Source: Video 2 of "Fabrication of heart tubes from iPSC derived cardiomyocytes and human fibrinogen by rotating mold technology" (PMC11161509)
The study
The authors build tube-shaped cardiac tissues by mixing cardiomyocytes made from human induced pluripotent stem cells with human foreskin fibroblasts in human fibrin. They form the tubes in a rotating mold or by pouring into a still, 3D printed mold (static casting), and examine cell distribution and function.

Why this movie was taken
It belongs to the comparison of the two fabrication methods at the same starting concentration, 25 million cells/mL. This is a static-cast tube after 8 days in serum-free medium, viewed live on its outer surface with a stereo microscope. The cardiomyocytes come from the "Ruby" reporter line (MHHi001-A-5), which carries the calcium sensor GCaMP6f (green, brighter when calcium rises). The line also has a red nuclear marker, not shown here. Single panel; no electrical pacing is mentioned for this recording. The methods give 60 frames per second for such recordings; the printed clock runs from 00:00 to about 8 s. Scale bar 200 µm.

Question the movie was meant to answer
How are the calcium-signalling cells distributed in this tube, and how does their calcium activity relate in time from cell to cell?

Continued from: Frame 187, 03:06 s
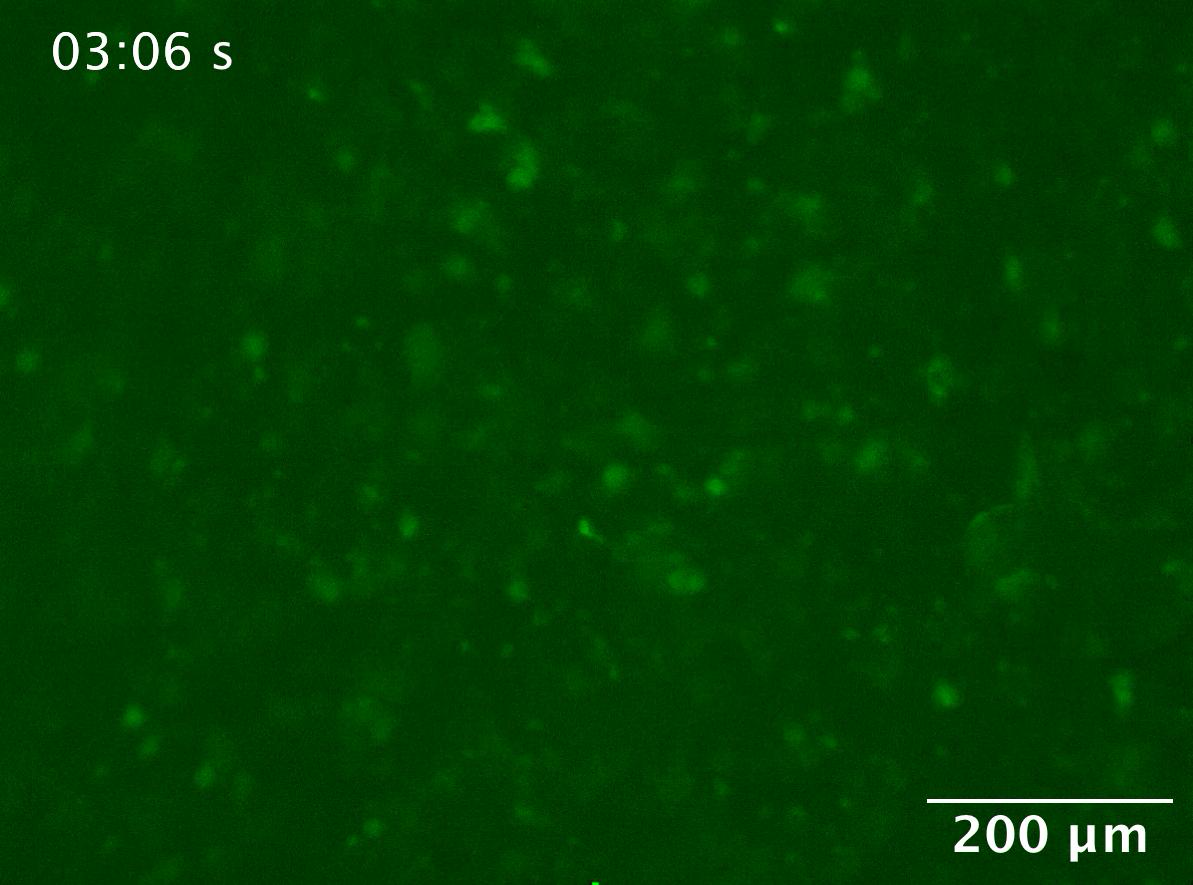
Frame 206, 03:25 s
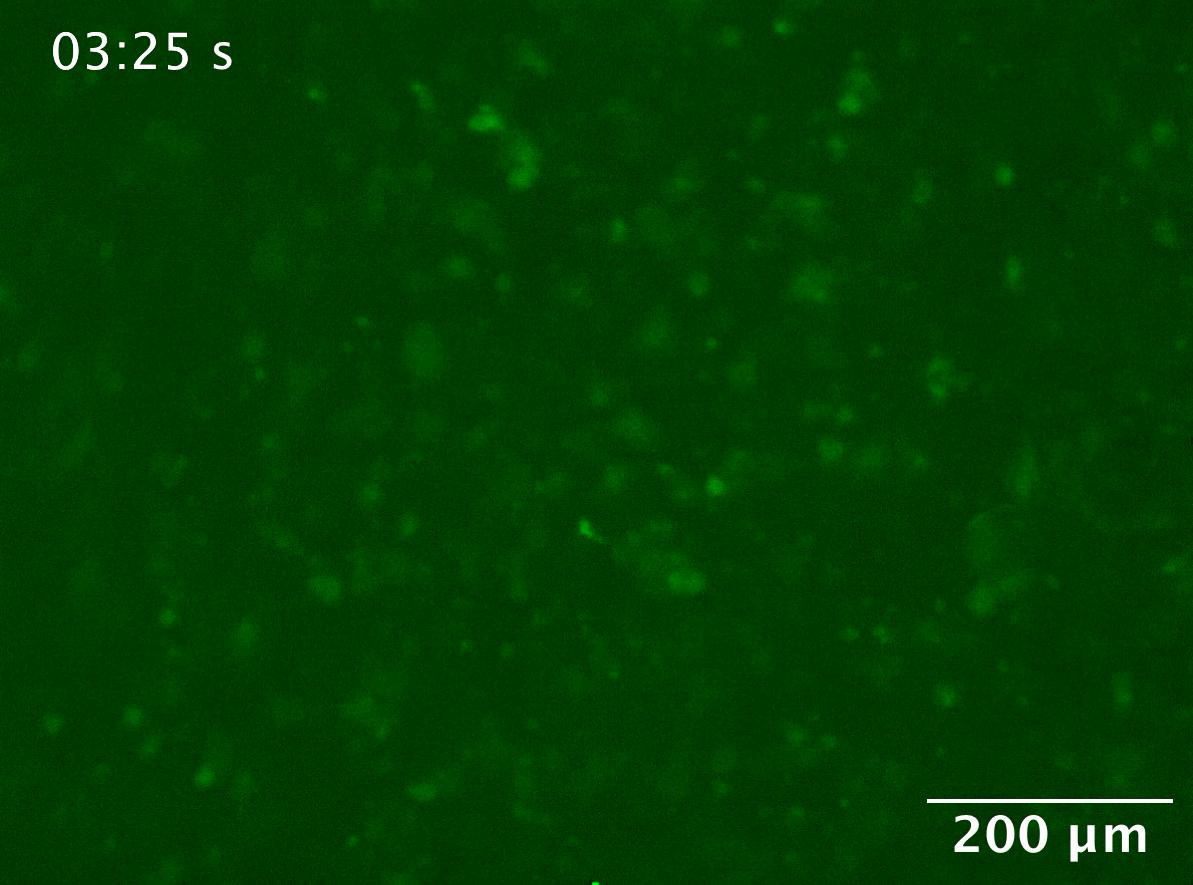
The cardiomyocytes are mainly clearing calcium over these 0.3 s: more than ten scattered cells dim, including a compact central one, probably one of the pair that fired near 03:00. It falls mostly after 03:12, giving a transient of about 0.5 s at half-height, close to the 0.6 s of the lower-right cluster.

In the neighbourhood left of the upper centre, the last cell recruited fades first, while the two earlier ones stay bright. That weakens the idea that all three form one coupled group, though different recovery times could also explain it. Right of centre, a cell ignites around 03:16 as another only about 30 µm away fades, again indicating separate rhythms at close range.

A different set rises near the upper left, upper right and lower left, without a front. At the right, the thin curved rim and the body at its lower end fade together by 03:25 while the broad cell they surround stays unchanged, which supports a separate thin cell, or coupled pair, clearing its calcium. Another cell beside the lower end starts its own transient meanwhile.

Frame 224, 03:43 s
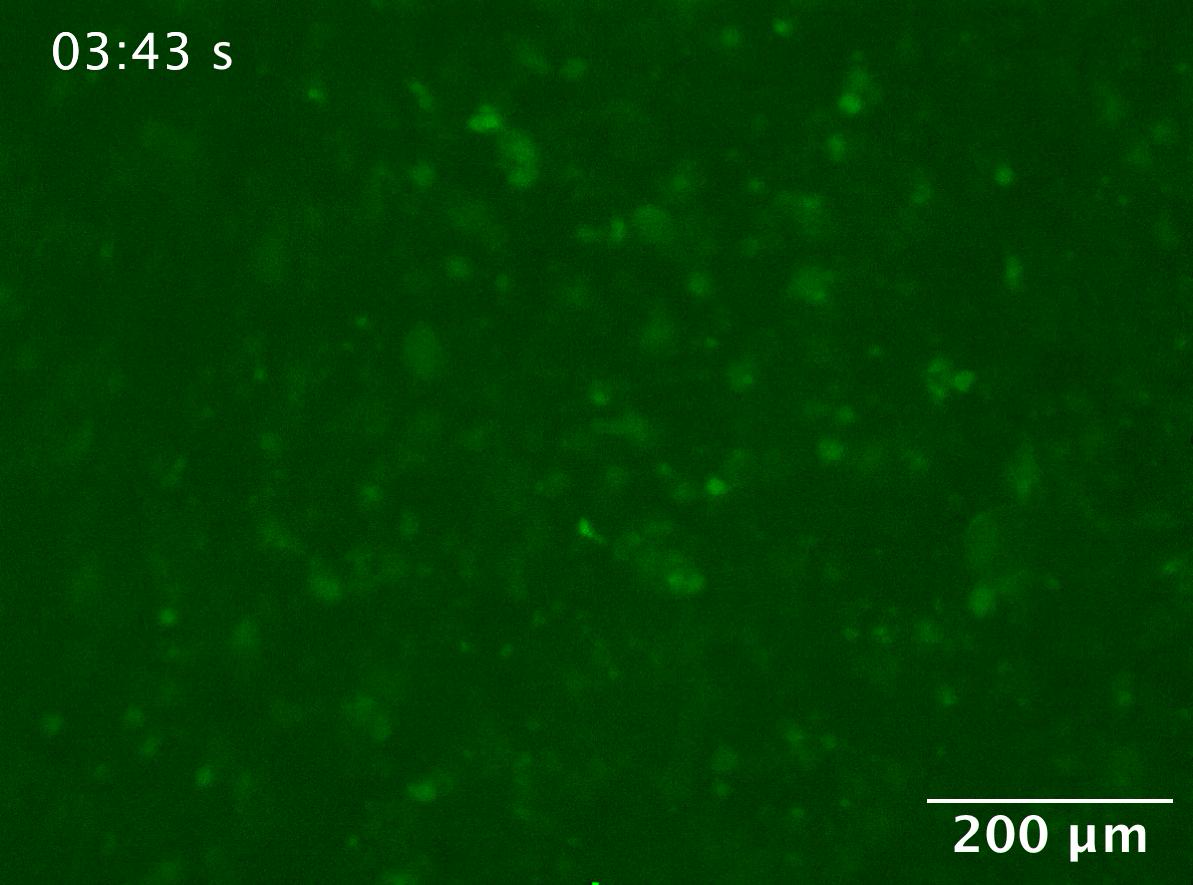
The cardiomyocytes again exchange active sets within 0.3 s, and their closest contacts still give mixed evidence for coupling. Between about 03:34 and 03:37, a compact cell at the right enters a transient while the lobed cell touching or nearly touching it, already bright, hardly changes. At the upper centre, a broad cell and a small one about 50 µm away rise together on either side of a cell that had already fired near 03:06 and stays bright. Just above centre another cell lights up, while the broad body about 35 µm below it becomes drawn out toward one side, perhaps stretched by a neighbour or joined by a second thin cell's calcium rise.

These onsets look simultaneous, but similar shared steps near 02:26, 02:36, 02:45, 02:55, 03:06 and 03:15 recur about every 0.16 s, reflecting video compression. The clustered starts and staggered recruitment noted earlier are therefore weak evidence for coupling.

Several cells near the right edge and lower right fade meanwhile, as calcium is cleared. No wave appears, and scattered, independent rhythms remain the best reading.

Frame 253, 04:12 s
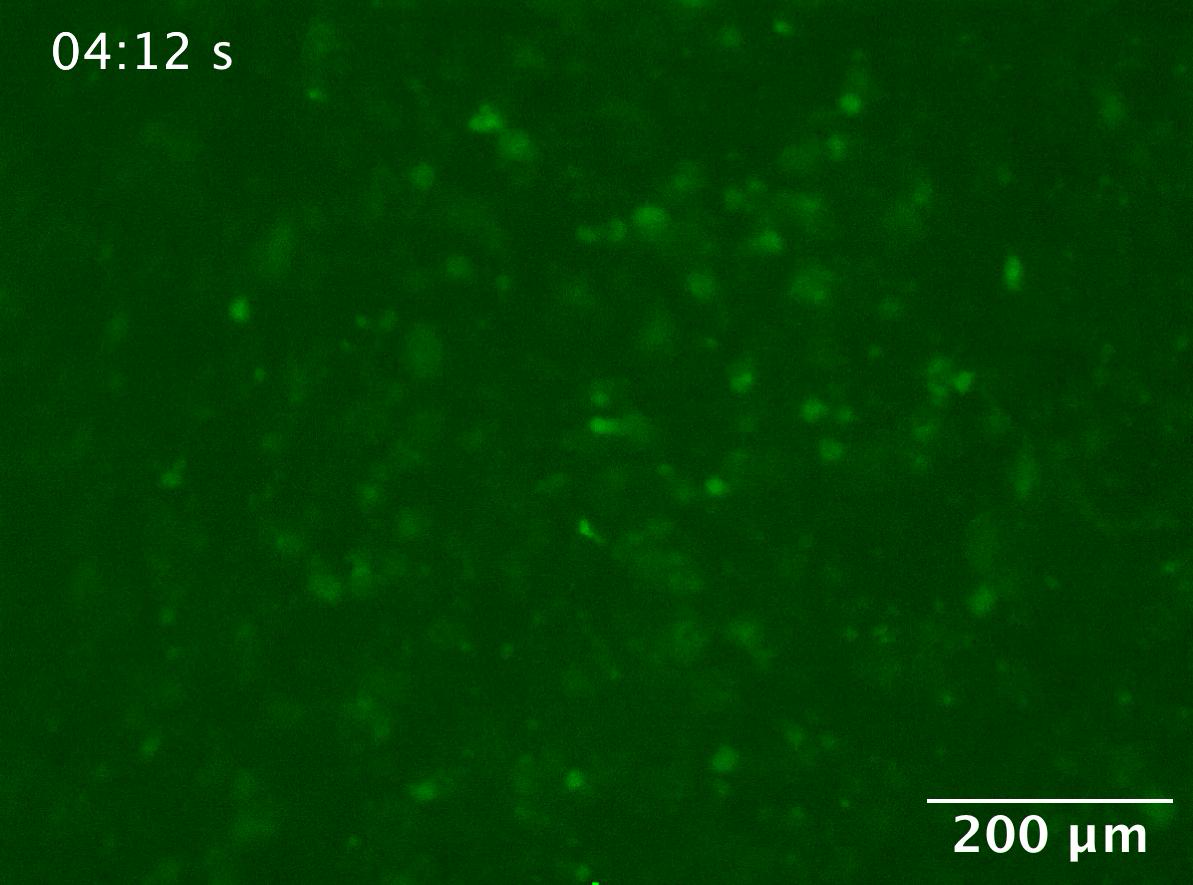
The cardiomyocytes again replace one active set with another over about 0.5 s, and one uncertainty from the last note becomes clearer. At the end of the drawn-out broad body just above centre, a compact region brightens by 03:48 and more strongly by 03:58, while the rest stays at an unchanged level. This favours a separate, adjoining cell starting its own transient over stretching of the broad body, although a local calcium rise within one cell remains possible.

Around 03:53–03:58, further cells rise at the left, lower centre and upper right. A compact one right of centre also ignites, while its neighbour about 25 µm away hardly changes. Meanwhile, two adjoining bodies below centre fade together, consistent with coupling or one lobed cell.

A broad upper-central body looks shorter and rounder around 03:58 because its upper part brightens over a steady, dimmer lower part. Two overlapping cells, with only the upper one firing, fit this better than contraction. Starts remain scattered, with no wave; their shared steps reflect compression.

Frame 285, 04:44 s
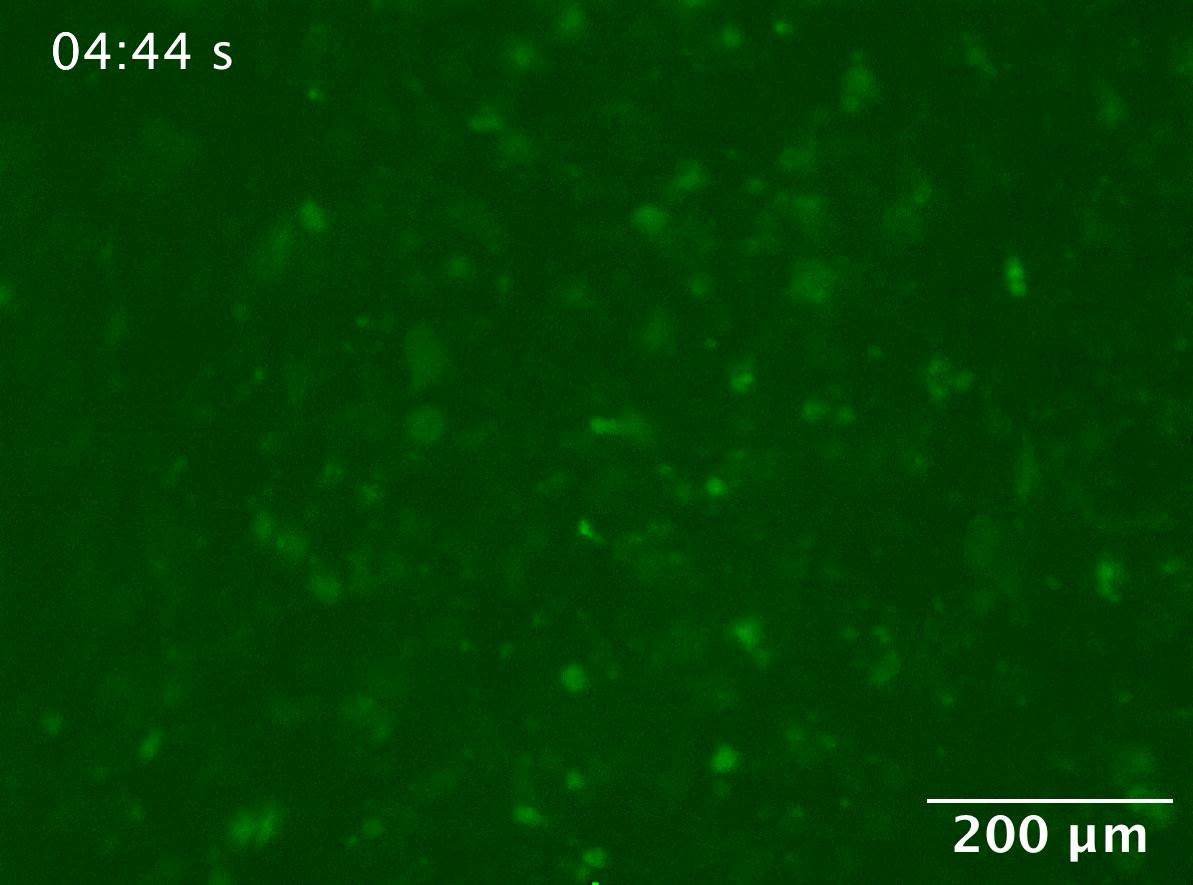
The cardiomyocytes again replace one active set with another over about 0.5 s, and two close contacts can now be followed through most of a transient. At the right, the compact cell that fired near 03:36 sinks gradually from about 04:00 and is near half its peak by 04:34, roughly 1 s after onset, while the lobed cell touching it hardly changes. Right of centre, the compact cell that fired near 03:58 holds until about 04:30, then drops, and its neighbour 25 µm away again barely changes. Clearance in one cell thus leaves the other unaffected, arguing against effective coupling in both pairs, although the steady partners may be inactive rather than independent.

At the lower left, two adjoining bodies brighten together by 04:17 and stay bright, consistent with a coupled pair or one lobed cell. Later, a cell near the right edge rises gradually from about 04:28, and compact cells left of centre and at lower centre appear by 04:39. These starts remain scattered, with no wave.

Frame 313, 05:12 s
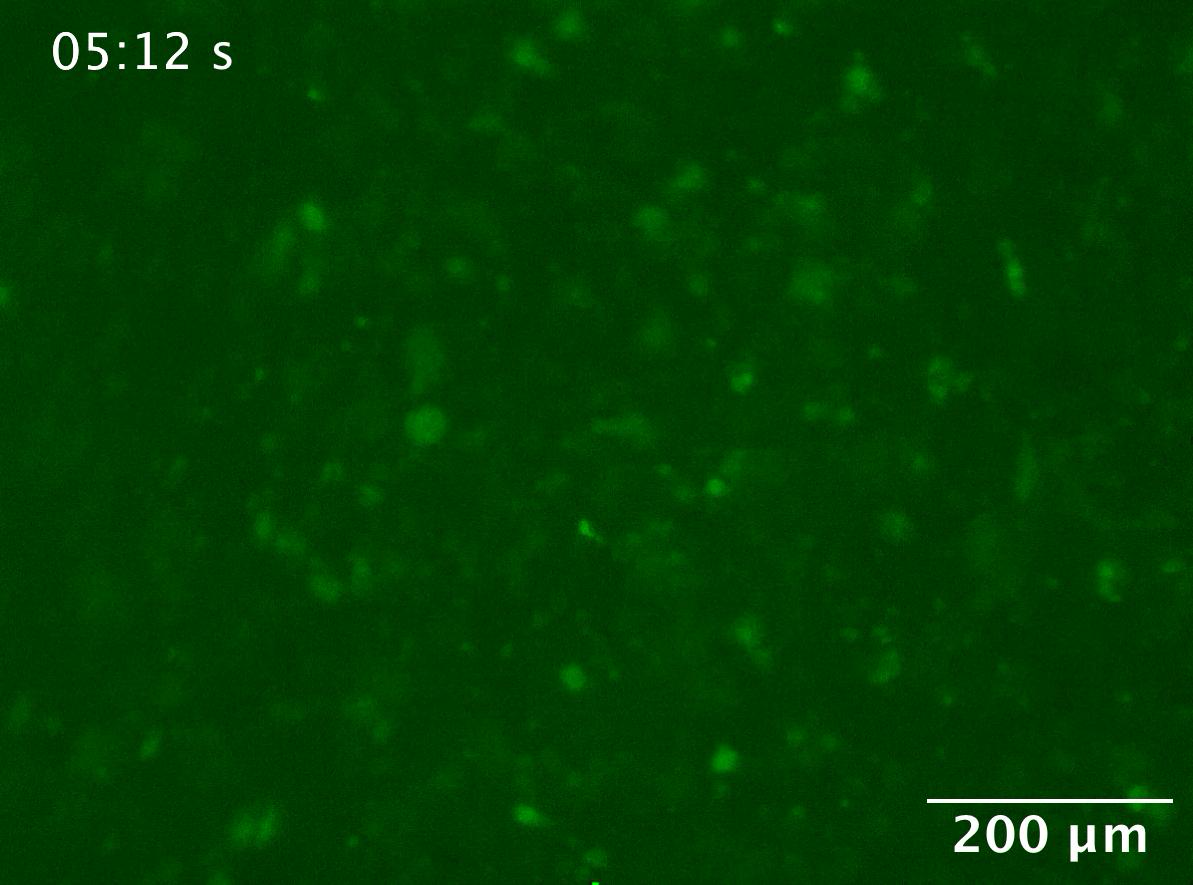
The cardiomyocytes again exchange active sets over about 0.5 s, and the drawn-out body just above centre now gives a clearer answer. Its compact end, bright since about 03:48, falls mostly between 04:44 and 05:04 and is nearly gone by 05:12, while the broad part hardly changes. Calcium clearing from one end alone supports two adjoining cells without effective coupling, with a transient of roughly 1 s in the smaller one; the broad one may simply be inactive.

Left of centre, a round cell has been rising steadily since about 04:40 and keeps climbing at 05:12, unusually slowly for a beat in this field. The broad cell about 55 µm above it does not change, so it neither drives nor follows the round one.

At the upper right, a compact bright body dims while a small separate cell lights at its upper end around 05:04, so the two together look longer, about 50 µm instead of 35. This is a neighbour's transient and not relaxation of the first cell. Several upper-central and lower-central cells fade while scattered others rise, without a wave.

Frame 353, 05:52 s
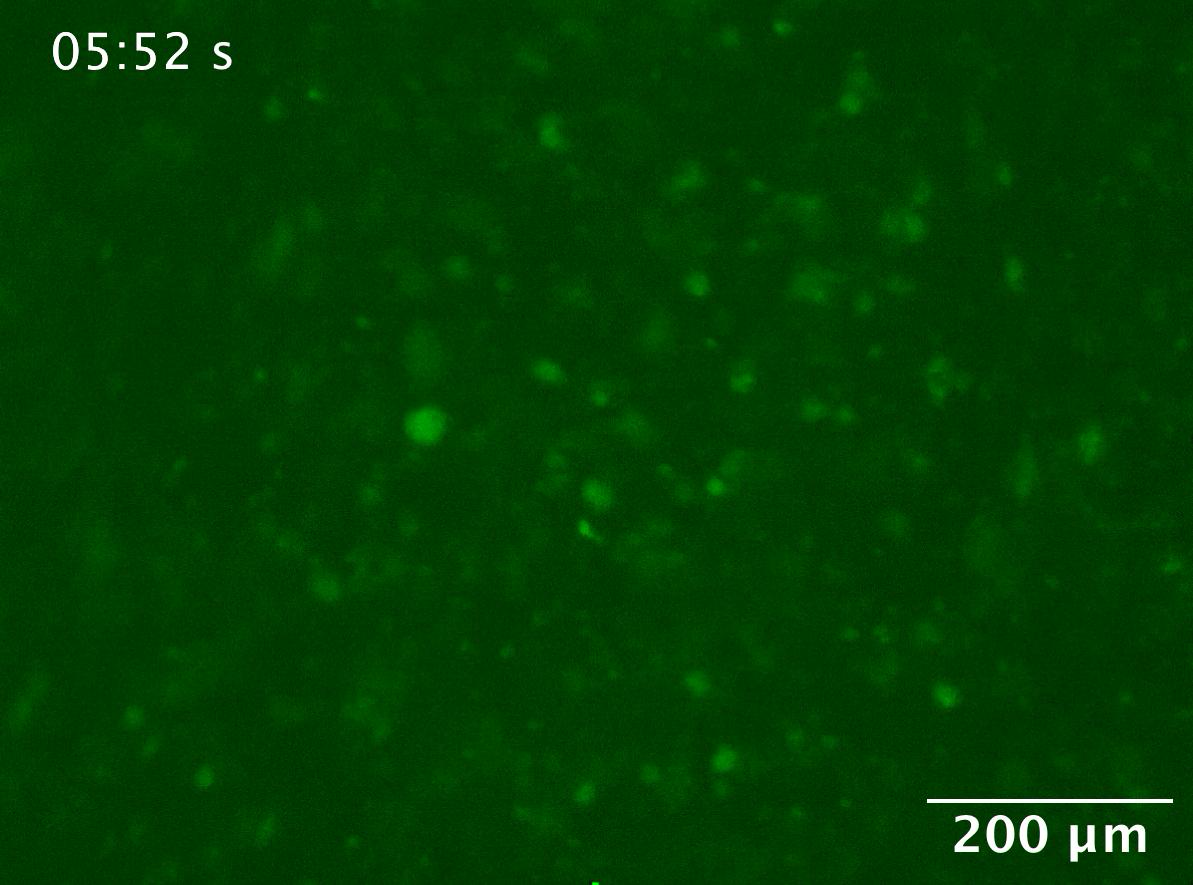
The cardiomyocytes exchange active sets again over about 0.65 s. The clearest new starts run upward from the centre: a compact cell about 30 µm from the steady elongated one rises from about 05:20. A small cell about 75 µm above it is rising by about 05:25, one about 105 µm above by 05:35, and others farther up by 05:52. This resembles slow spread, but a broad cell among them gets no brighter, and the implied speed (about 0.5 mm/s) is about a hundredth of the 5 cm/s reported for stem cell-derived cardiomyocytes [PMC9031673]. The small cell also fired near 01:17 and 03:35 while the other two stayed dark, so staggered independent firing is much likelier.

The round cell left of centre climbs until about 05:45, a rise of more than 1 s, then levels off; such a slow climb suggests prolonged calcium entry or release. The broad cell above it stays unchanged. Two adjoining lower-left bodies, the pair from 04:17, now part company: one is mostly clear by about 05:35 while the other still keeps well over half its signal. They shared an onset but not a recovery, so they are probably two cells.

At the upper right, the small cell that lit at the end of a compact body clears by about 05:42, so the pair looks shorter again.

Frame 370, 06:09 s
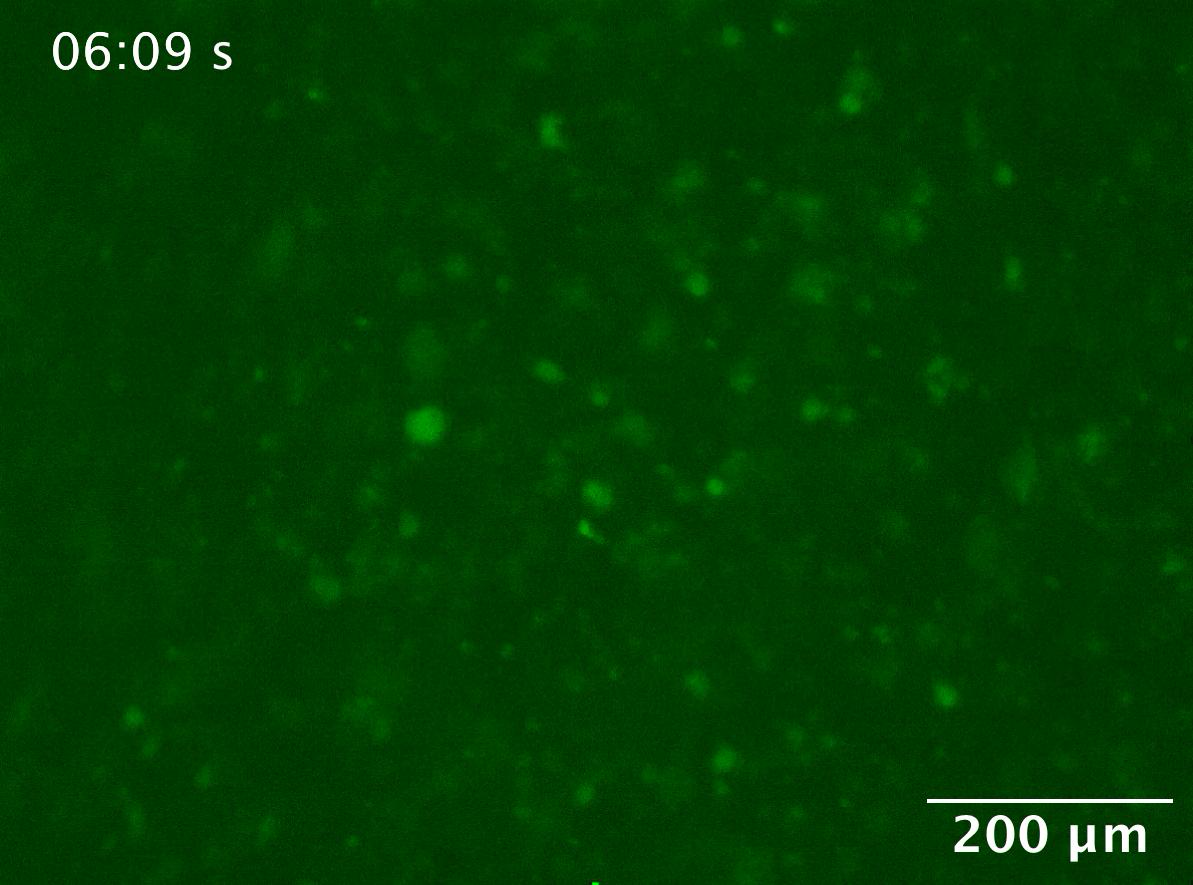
The cardiomyocytes at the right are mainly clearing calcium over about 0.3 s: at least four scattered cells there dim, mostly between 06:00 and 06:03. Among the fading cells others start, including a compact cell at the upper right, one near the upper edge and small ones left of centre and at lower left. The shared step at 06:03 reflects compression, so it is weak evidence for synchrony.

Right of centre, one member of a pair about 25 µm apart rises by 06:03 while its partner hardly changes. This is the pair whose one cell fired near 03:58. It has fired again after about 2.1 s, again without recruiting its partner, strengthening the case for an independent rhythm, although the partner may be unable to respond.

The round cell left of centre has passed its peak and begins to dim, about 1.3 s after its rise began. It is therefore in a single large, slow transient whose clearance has started. The cells that lit in sequence upward from the centre mostly remain bright, but no clear front continues beyond them.

